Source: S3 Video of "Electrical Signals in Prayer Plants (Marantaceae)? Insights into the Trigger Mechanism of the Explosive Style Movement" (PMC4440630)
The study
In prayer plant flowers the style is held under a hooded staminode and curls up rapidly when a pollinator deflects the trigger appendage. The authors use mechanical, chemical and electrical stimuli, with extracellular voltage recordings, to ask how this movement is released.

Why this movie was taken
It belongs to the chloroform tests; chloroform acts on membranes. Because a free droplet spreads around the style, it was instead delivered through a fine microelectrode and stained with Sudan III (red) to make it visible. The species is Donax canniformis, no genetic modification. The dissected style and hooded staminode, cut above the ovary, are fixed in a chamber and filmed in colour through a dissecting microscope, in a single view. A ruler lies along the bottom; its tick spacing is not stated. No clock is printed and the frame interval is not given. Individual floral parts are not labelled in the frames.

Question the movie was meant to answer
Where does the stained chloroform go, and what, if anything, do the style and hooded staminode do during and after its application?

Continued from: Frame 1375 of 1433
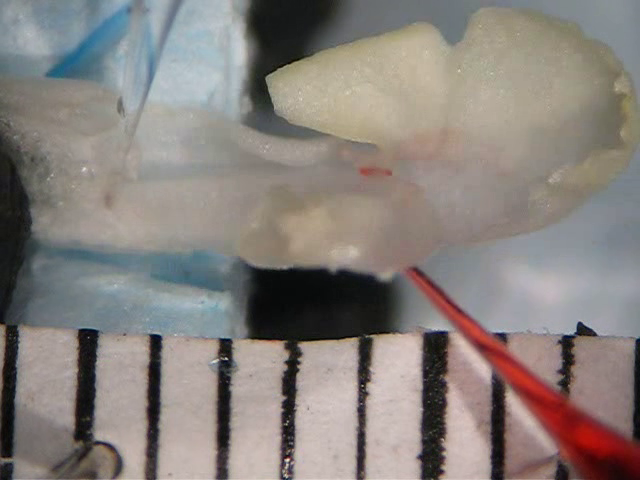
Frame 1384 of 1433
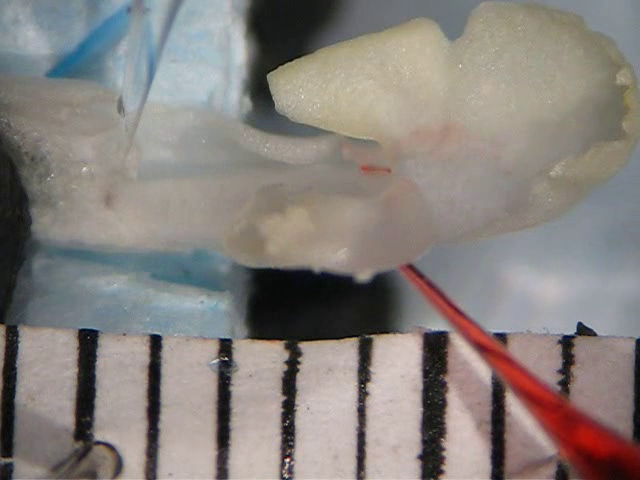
The style's movement is now fading into a slow, decelerating tail. The probable style head creeps further toward the base, fastest just after frame 1375 and hardly at all by 1383, while the hooded staminode opens slightly more, mostly by 1377. My last note called the throw nearly finished, but this small remainder is still visible. It fits viscous relaxation of tissue after its elastic energy has been spent; slow water redistribution between style cells could also contribute.

As the head slows it becomes clearer, showing a pale, crumbly clump beside a darker hollow. In Marantaceae the style head carries the flower's own pollen and a stigmatic cavity, so these are probably pollen and perhaps that cavity, which strengthens its identification as the style head. No pollen transfer is shown.

The Sudan III blush remains in the hood near the application site without obvious spread. Neither structure sags, so any chloroform damage to membranes has not yet caused visible general turgor loss.

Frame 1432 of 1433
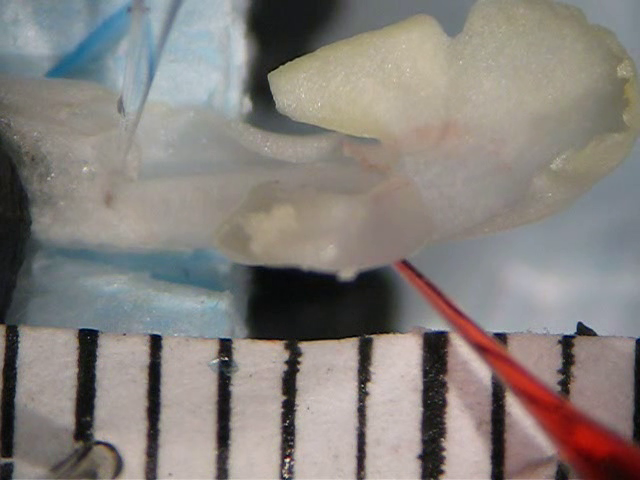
The style stays released, and only a fading creep remains of its movement. The style head edges further toward the base, mostly before frame 1408 and barely afterwards, while the hooded staminode opens only very slightly more. This long deceleration fits viscous relaxation or slow water redistribution in an already curled style; in Goeppertia, cells on the lower side take up water when the style curls (PMC6309734). Neither part springs back or visibly collapses.

Some of the fourth dose is also redistributing. The sharp Sudan III streak at the seam fades from about frame 1387 to 1405, leaving a diffuse blush at its edge. Earlier surface doses left crisp dye as they dried, so this liquid was probably drawn along the gap or into adjacent tissue, not simply evaporated.

Overall, three doses on the exposed surface of the style produced no release, whereas the style sprang soon after chloroform entered the seam between style and hood. That favours an effect at this contact, such as a weakened hold or membrane damage in the style nearby. A single flower, with a microelectrode that was moved repeatedly and lay against the same spot, cannot exclude mechanical release, nor show whether an electrical signal was involved.

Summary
In a prayer plant flower, the hooded staminode holds the style under tension until a disturbance releases it in one irreversible curl. Here the set flower receives three doses of chloroform on the exposed translucent surface of the style (starting at about frames 61, 331 and 559). Each dose spreads and then shrinks, leaving Sudan III on the epidermis; by 994 almost all liquid has gone, without a curl. Four abrupt whole-flower shifts follow (about 997, 1138, 1255 and 1336). The first, toward the base, coincides with the microelectrode starting to move; the next two bring the flower back to its original position, and the last carries it slightly beyond. They leave style and hood in their set arrangement and are probably mechanical.

After the microelectrode is moved to a thin flap of the hood beside the lobe, a fourth dose enters the seam between hood and style (1357–1363). Hood and outer style bend by 1369. By 1372 the style head has been thrown toward the base and the hood swings open. A decelerating creep follows to 1432, probably viscous relaxation after stored elastic energy is spent.

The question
Partly answered. The movie clearly shows where the visible stain goes: surface doses stay local and dry to crisp marks (181, 541, 901, 994), while the fourth runs along an apparent seam to the style head (1363–1369) and leaves a diffuse blush in the hood (1432). Sudan III need not mark how far chloroform itself penetrated.

The response is also clear: no curl after three surface doses, then explosive release and hood opening soon after the fourth (1369–1375). The final form matches that in this study's Donax movie of trigger deflection, so it is the normal movement. The cause is not settled. A weakened hold or membrane damage near the seam fits the timing, and in the study's Goeppertia movie a free chloroform droplet is also followed by release, after a wait. But the microelectrode lay at the same spot, had been moved repeatedly and shifted as the style sprang, so contact, liquid pressure or delayed effects of earlier doses remain possible. One flower without a solvent-free control shows no electrical mechanism.

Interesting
1. Release depended on where chloroform went. Only the dose in the seam preceded a curl, so the contact between style and hood, perhaps the basal plate, may be the sensitive site, while the exposed style surface tolerates solvent. Moderate confidence; cumulative dose and microelectrode contact are confounded. Test: randomised single doses at each site, with dyed inert liquid and needle-only controls.

2. Hood and outer style bent (1363–1369) before the main throw (1369–1372), while the style near the clamp stayed still. This could be early style movement, or hood softening that removes a restraint. Low to moderate confidence on the cause. Test: high-speed filming from two angles, with chloroform applied separately to isolated style and staminode.

3. The hood swung widely open and did not close again by 1432. It does the same after plain trigger deflection in Donax, so solvent softening is not needed: the staminode is probably itself prestressed, or pushed open by the style. Moderate confidence. Test: cut the style in untreated set flowers and measure hood recoil, then repeat with plasmolysed tissue to separate turgor from wall elasticity.

